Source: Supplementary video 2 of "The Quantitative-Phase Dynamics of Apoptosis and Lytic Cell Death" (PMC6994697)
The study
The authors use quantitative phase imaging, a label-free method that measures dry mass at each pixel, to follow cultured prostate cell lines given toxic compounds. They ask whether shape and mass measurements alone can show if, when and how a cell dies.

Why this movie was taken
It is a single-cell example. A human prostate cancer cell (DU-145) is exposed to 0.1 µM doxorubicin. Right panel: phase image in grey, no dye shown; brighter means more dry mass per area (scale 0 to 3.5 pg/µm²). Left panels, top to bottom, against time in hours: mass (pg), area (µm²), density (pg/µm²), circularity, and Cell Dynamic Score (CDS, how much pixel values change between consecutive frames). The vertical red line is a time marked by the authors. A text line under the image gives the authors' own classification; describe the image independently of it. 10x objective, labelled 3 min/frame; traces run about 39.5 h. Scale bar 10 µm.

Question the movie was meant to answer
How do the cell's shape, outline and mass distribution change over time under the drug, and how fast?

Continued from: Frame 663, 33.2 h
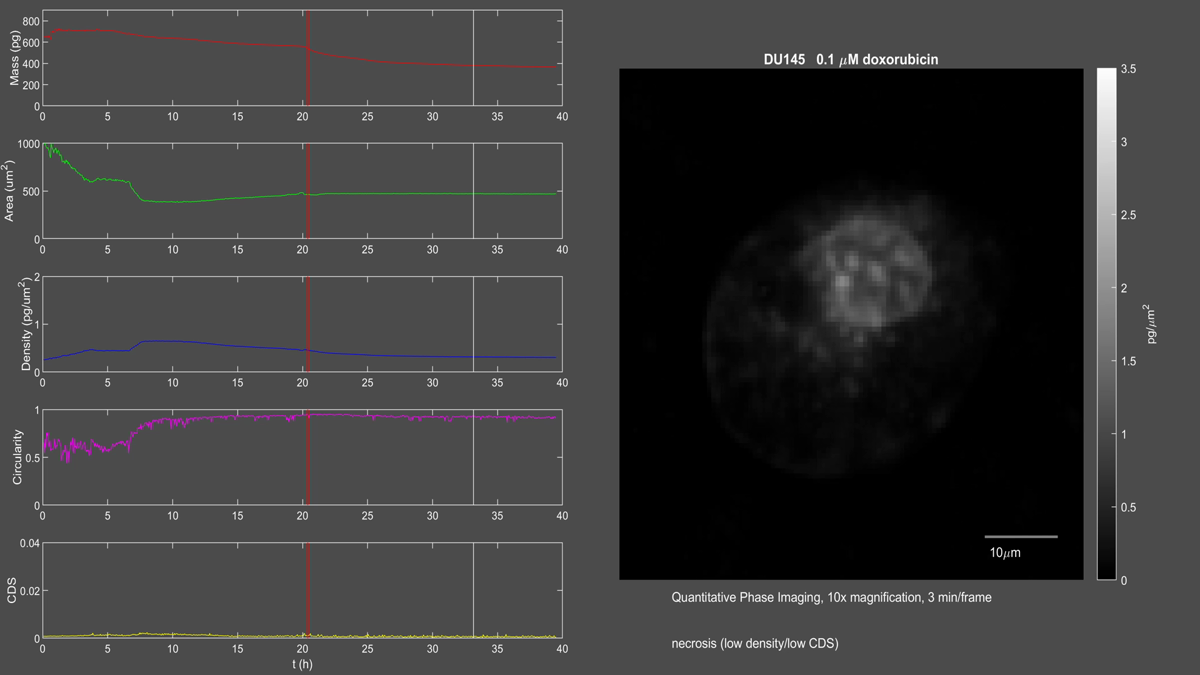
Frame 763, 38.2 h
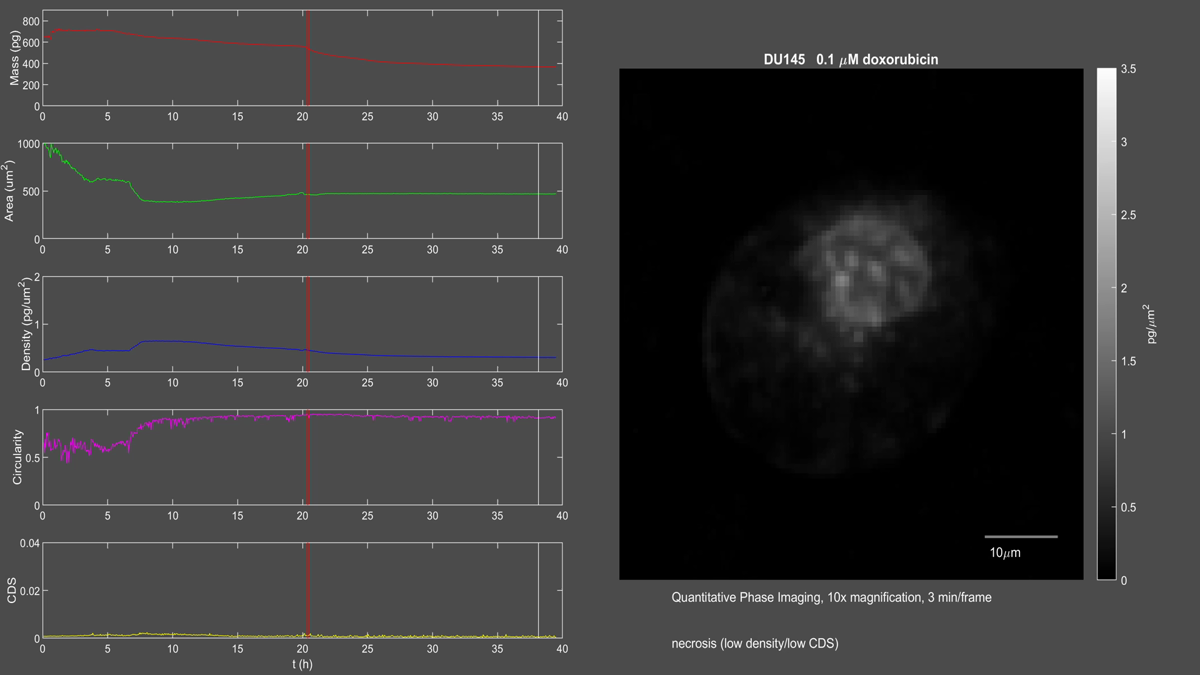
The dead cell has become a nearly inert residue, with too little chemistry or force left to rebuild it or take it apart. Over 5 h its mass falls only from about 380 to roughly 370 pg, 2–3 pg/h and within reach of background error, while plotted area stays near 470 µm². The nuclear border, internal clumps, perinuclear strands, a small low-mass pocket in the outer cytoplasm and the faint rim all keep their places.

About 18 h after the membrane failed, the remnant still holds nearly two-thirds of the mass it had then. That is a lot for chromatin and cytoskeleton alone, so denatured proteins have probably aggregated onto this framework, along with trapped organelles and membranes.

The nucleus still shows no karyolysis, which supports weak or exhausted nuclease and protease activity. In tissue, phagocytes usually clear such remnants; here no cell is seen engulfing it. CDS near zero reflects this stillness, but cannot show what killed the cell.

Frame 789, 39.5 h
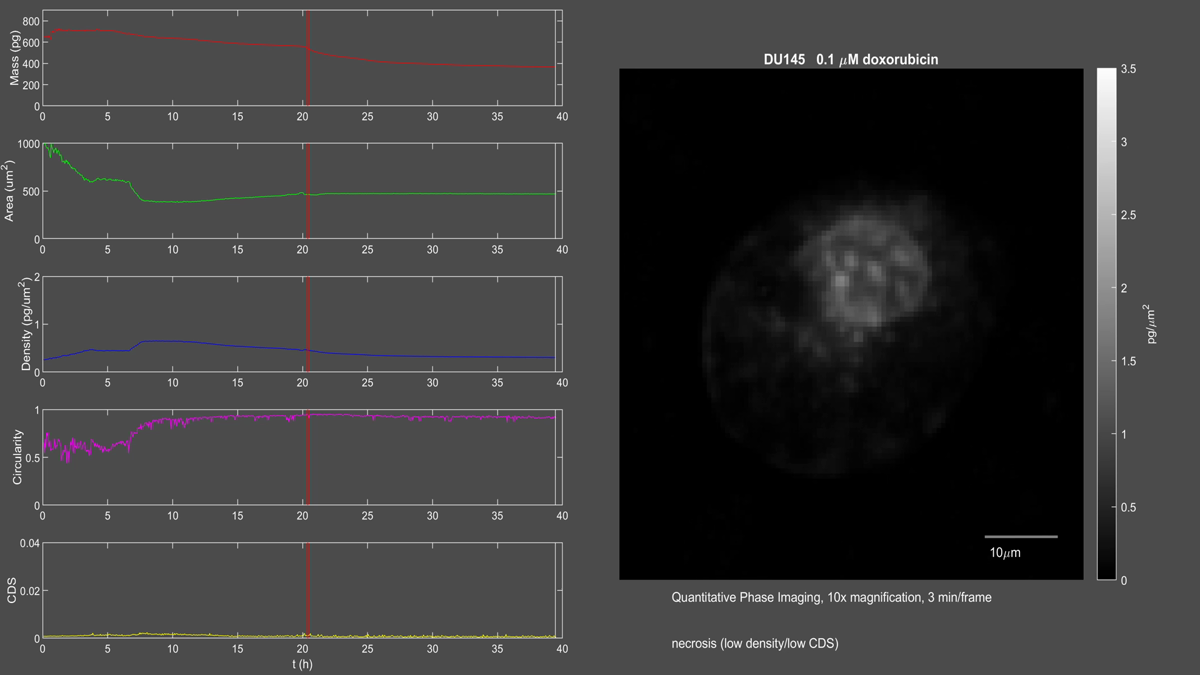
The dead cell does not visibly change over this last hour or so. Its nuclear border, internal clumps, perinuclear strands and faint rim keep their arrangement, mass stays near 370 pg, plotted area near 470 µm² and CDS near zero. The remnant has settled into a stable, mostly insoluble residue, and about 19 h after the membrane failed there is still no karyolysis or fragmentation.

Over the whole movie, the cell lost more than half its footprint in under 8 h while keeping nearly all its mass, then swelled slowly from about 11 to 20 h, and finally leaked at a slowing rate until about half its peak mass was left. Rounding, probably a loss of adhesion under cortical tension, therefore came some 13 h before membrane rupture. That order fits slow, necrosis-like death, but with no caspase marker shown and no untreated cell, neither the pathway nor doxorubicin's role is proven.

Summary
An adherent cell keeps its shape through a balance of adhesion, cortical tension and osmotic control, and this DU-145 cell appears to lose these in sequence. From 0 to about 3.6 h it retracts from a plotted 1000 to 600 µm² while holding about 700 pg. (Mass, density and the scale bar all imply areas about 2.6 times larger, near 2500 and 1570 µm².) It pauses, briefly spreading a thin sheet from one end at 3.7–4.2 h, then rounds up at 6.5–7.6 h to a plotted 400 µm², probably as its adhesions release under cortical tension. From about 11 to 20 h it swells slowly and its cytoplasm thins, consistent with water entry and slow loss of contents. Its outer granules stop rearranging between about 10 and 14 h. At 19.6–20.2 h the nucleus contracts, the outline then steps inward by 4–5% and mass starts to drain; the authors mark membrane rupture at 20.4 h. The leak then slows, leaving about 370 pg by 39.5 h: a faint rim and strands around an intact-looking nucleus. I see no blebs, apoptotic bodies or bursting.

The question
The movie answers the descriptive question clearly for one cell. Plotted area falls by about 100 µm²/h at first (0–3.6 h), then by roughly 200 µm² within about an hour near 7 h, and recovers by about 10 µm²/h (11–20 h). Circularity rises from about 0.6 to 0.9, mostly between 6.5 and 9 h. Mass loss averages about 10 pg/h from 5 to 20 h and only 6 pg/h just before rupture. It jumps to about 50 pg in the first hour after, is 20–25 pg/h by 22–23 h, and ends at a few pg/h. CDS never exceeds about 0.0025, whereas an apoptotic DU-145 cell at the same dose, in the paper's companion video, blebs and fragments at 12–13 h with CDS above 0.04. How the cell dies is only partly answered: the course fits slow lytic death, but one cell without a caspase marker or an untreated control cannot prove the pathway or doxorubicin's role. In kidney cells, doxorubicin can cause PARP1-dependent, p53-independent necrosis, though with nuclear swelling (PMC4629133) rather than the contraction seen here.

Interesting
1. The cell loses about 150 pg between 5 and 20 h, before rupture, and does so even when outlined generously. Small membrane lesions, or protein breakdown with export of the products, could explain it. Confidence is moderate. Propidium iodide, LDH release and protease inhibitors could separate these.

2. Nuclear contraction, inward step of the outline and mass loss follow one another within about half an hour. Ions and water probably equilibrate before macromolecules escape, and the later slow release may be limited by opening size or protein breakdown. Confidence is good for the order, low for the cause. In ferroptosis, rupture after swelling needs the membrane protein NINJ1 (PMC10987646), so NINJ1 knockout, dextrans of several sizes and osmotic protectants would test this.

3. The nucleus keeps its border and clumps for about 19 h after rupture, and about half the peak mass remains. Nucleases may be weak, and proteins may have aggregated onto the framework. Persistence is clear; its cause is a guess. DNA and lamin staining, added DNase, and detergent extraction with proteomics could test it.

